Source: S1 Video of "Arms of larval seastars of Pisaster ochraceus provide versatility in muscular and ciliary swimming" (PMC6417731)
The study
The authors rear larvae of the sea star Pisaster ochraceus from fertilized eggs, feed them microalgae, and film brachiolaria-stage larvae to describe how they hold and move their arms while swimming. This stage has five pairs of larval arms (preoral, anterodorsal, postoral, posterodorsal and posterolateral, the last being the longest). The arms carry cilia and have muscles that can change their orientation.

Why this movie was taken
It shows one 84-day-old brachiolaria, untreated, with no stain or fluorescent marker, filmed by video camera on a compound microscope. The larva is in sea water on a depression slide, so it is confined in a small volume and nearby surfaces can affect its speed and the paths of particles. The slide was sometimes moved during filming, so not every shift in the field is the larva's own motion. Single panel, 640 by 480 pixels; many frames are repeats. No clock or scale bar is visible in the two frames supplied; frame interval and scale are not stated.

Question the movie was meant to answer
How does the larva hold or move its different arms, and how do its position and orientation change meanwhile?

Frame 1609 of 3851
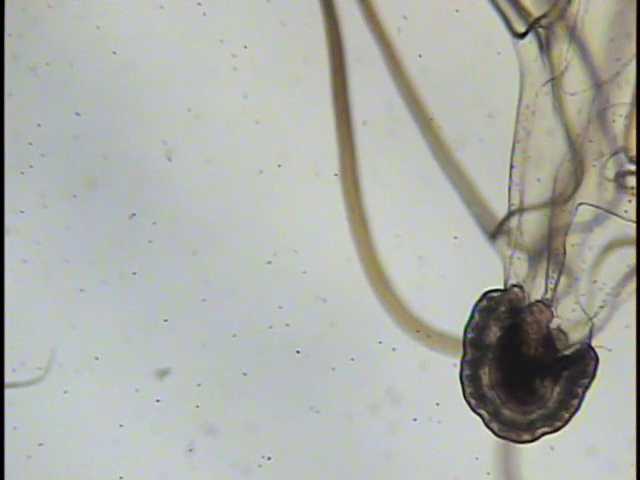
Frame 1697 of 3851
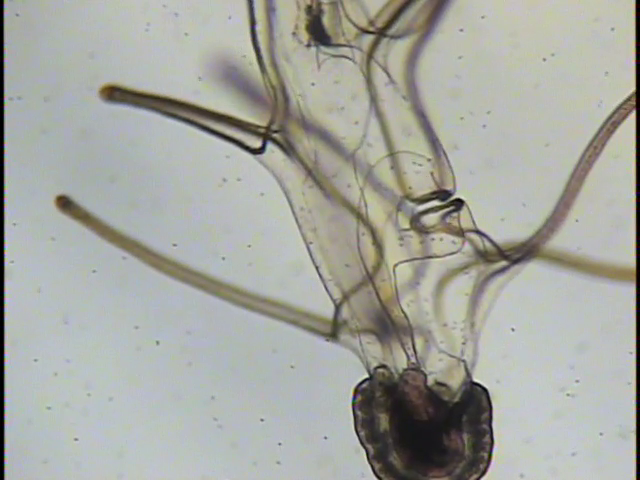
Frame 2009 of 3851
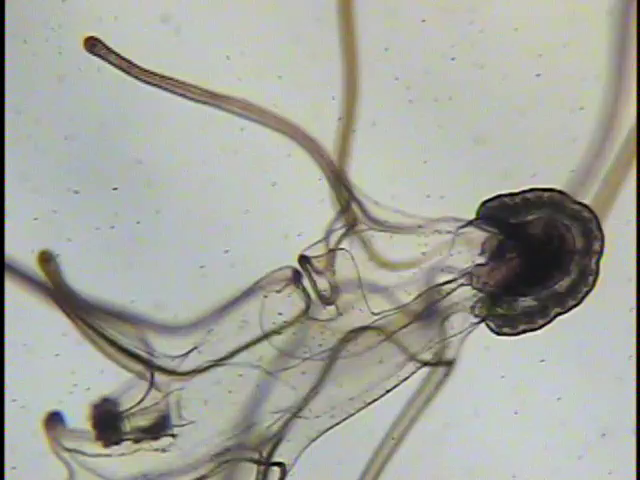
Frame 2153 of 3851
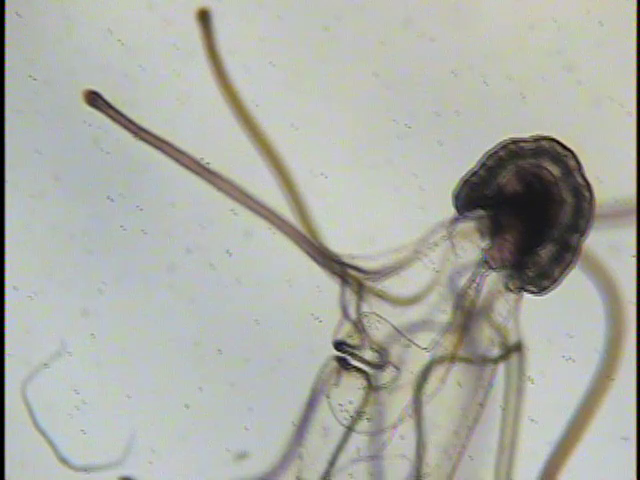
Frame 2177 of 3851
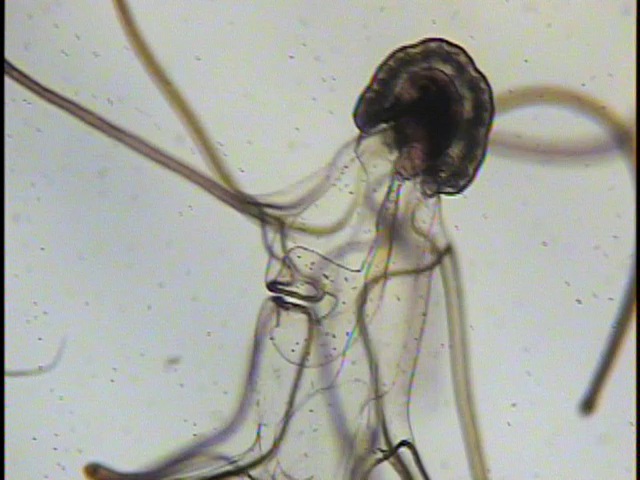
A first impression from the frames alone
The rear arm makes a base-led stroke whose shape differs between the forward sweep and the hooked return. Seen: the base swings first and the outer shaft lags. The arm arches forward at 1540-1609, then returns as a deep U or hook with the tip still pointing forward at 1650, 2177 and 2833-2859. The base can move against the trunk's rotation. Established: rotational drag resists an arm's motion through water and cannot by itself drive the base ahead of the turn or against it. Inference: a muscular hinge near the base with a compliant, drag-bent shaft would make a non-reciprocal stroke. That shape could produce net force even where viscosity matters, or could limit drag on the return. Elastic recoil could power one half of the cycle.

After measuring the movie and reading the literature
Starfish larva's rear arm swings base first
In one starfish larva, a long rear arm swung from its base while the outer part trailed, so it had a different shape on the forward and return swings, much like a travelling-bend stroke the paper already describes in other larvae.

What this movie cannot test comes first: whether muscle drives the arm, whether the shaft is bent by drag, whether it recoils elastically, and whether the stroke gives thrust. There is no muscle relaxation, stiffness, 3D view, force or clock, and only one larva.

What is seen is clear. The long rear (posterolateral) arm swings from its base while the outer part trails, in 3 of 3 forward sweeps followed (two measured; one by eye). In 2 of 2 measured strokes the return has another shape: the base swings back while the outer part still points forward, giving the hook. At nearly equal base angles, and at the same distance along the arm, the outer part differs by 139 degrees in stroke 1 (frames 1520 and 1604) and 198 in stroke 2 (2682 and 2857); re-seeding error is 3-5 degrees. In stroke 2 the bend moves steadily outward; in stroke 1 its measured position is noisy and once steps back.

Simple dragging by the turning body does not explain this. On the first forward sweep the base turned about 75 degrees one way while the trunk turned 29 the other. A neighbouring posterodorsal arm stayed within 14 degrees of the trunk line in stroke 2 and 26 in stroke 1, so drag may have some effect, but far less than the roughly 100-degree swing. Projection is unlikely as the main cause, since visible arm length varies only about 3 percent, but depth was not measured and trunk landmarks drift up to 17 degrees.

The reader's list needs correcting. At 2696-2752 both rear arms are in view moving oppositely, and the hook there is the other arm. The arm at 2177 cannot be followed.

So the observation holds and the interpretation is partly supported: base-led and non-reciprocal in shape, yes; the hinge-plus-compliant-shaft mechanism, undecided. A bend of nearly constant sharpness fits a passive shaft or one bent by muscle. The trunk turns the same way in both half-strokes and elsewhere, so no turning is credited to the stroke.

The paper reports the main behaviour in other larvae: bends travelling base to tip and opposite-phase strokes, with both arm shapes visible in its Figure 2. For this larva it describes fixed arms in a 0.7-second excerpt; Figure 6 has no strokes. What is left is a further, unremarked example and a small measurement. Searches found no closer paper.

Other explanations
1. Projection of roll: against, arm length in view constant within about 3 percent and hysteresis of 139-198 deg; for, focus differs along the arm and trunk landmarks drift up to 17 deg. 3D not available. About 5 percent as main cause.
2. Arm dragged passively by body turning or flow: against, base turns opposite to trunk, PL arms move oppositely at once, posterodorsal arm nearly follows the trunk; for, posterodorsal arm does drift 14-26 deg and looks slightly bent during turns, so some drag is likely. About 3 percent as main cause.
3. Stage movement: shifts position but not angles within the body. About 1 percent.
4. Active bending along the shaft instead of hinge plus drag: not excluded, about 50 percent.
5. Elastic recoil powering one half: no test; about 15 percent.
6. Stroke gives net force or turning here: not shown. Trunk turns the same way in both half-strokes and at other times; authors attribute a turn of this larva to ciliary currents.

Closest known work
PMC6417731 (opened; source): same species, arm, base-to-tip bend, opposite-phase pair. Left as new: a second look at strokes in the 84-day S1 larva and the angle loop. Its cited Lacalli and Gemmill accounts were not opened. PMC5130983 (opened, matched passages only): Asterias brachiolaria neuropeptides and anatomy; no arm-stroke kinematics in those passages. PMC8061355 (passive waves in elastic filaments), PMC12211559 (bending swimming legs), PMC4241991 (scallop theorem): abstracts only, general principle in other bodies.

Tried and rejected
Pooling all hooks as one arm (two arms are in view at 2696-2752). Frames 2234/2241 (decoding glitches). Crediting the trunk's turn to the strokes. Speed or Reynolds number (frame interval not stated). Relying on the last visible stretch of cut-off arms; replaced by a fixed 300-px distance with 40 re-seedings. Relying on the rudiment alone at 2794-2857, where it is cut off; the elbow-mouth line differs from it by up to about 12 deg.

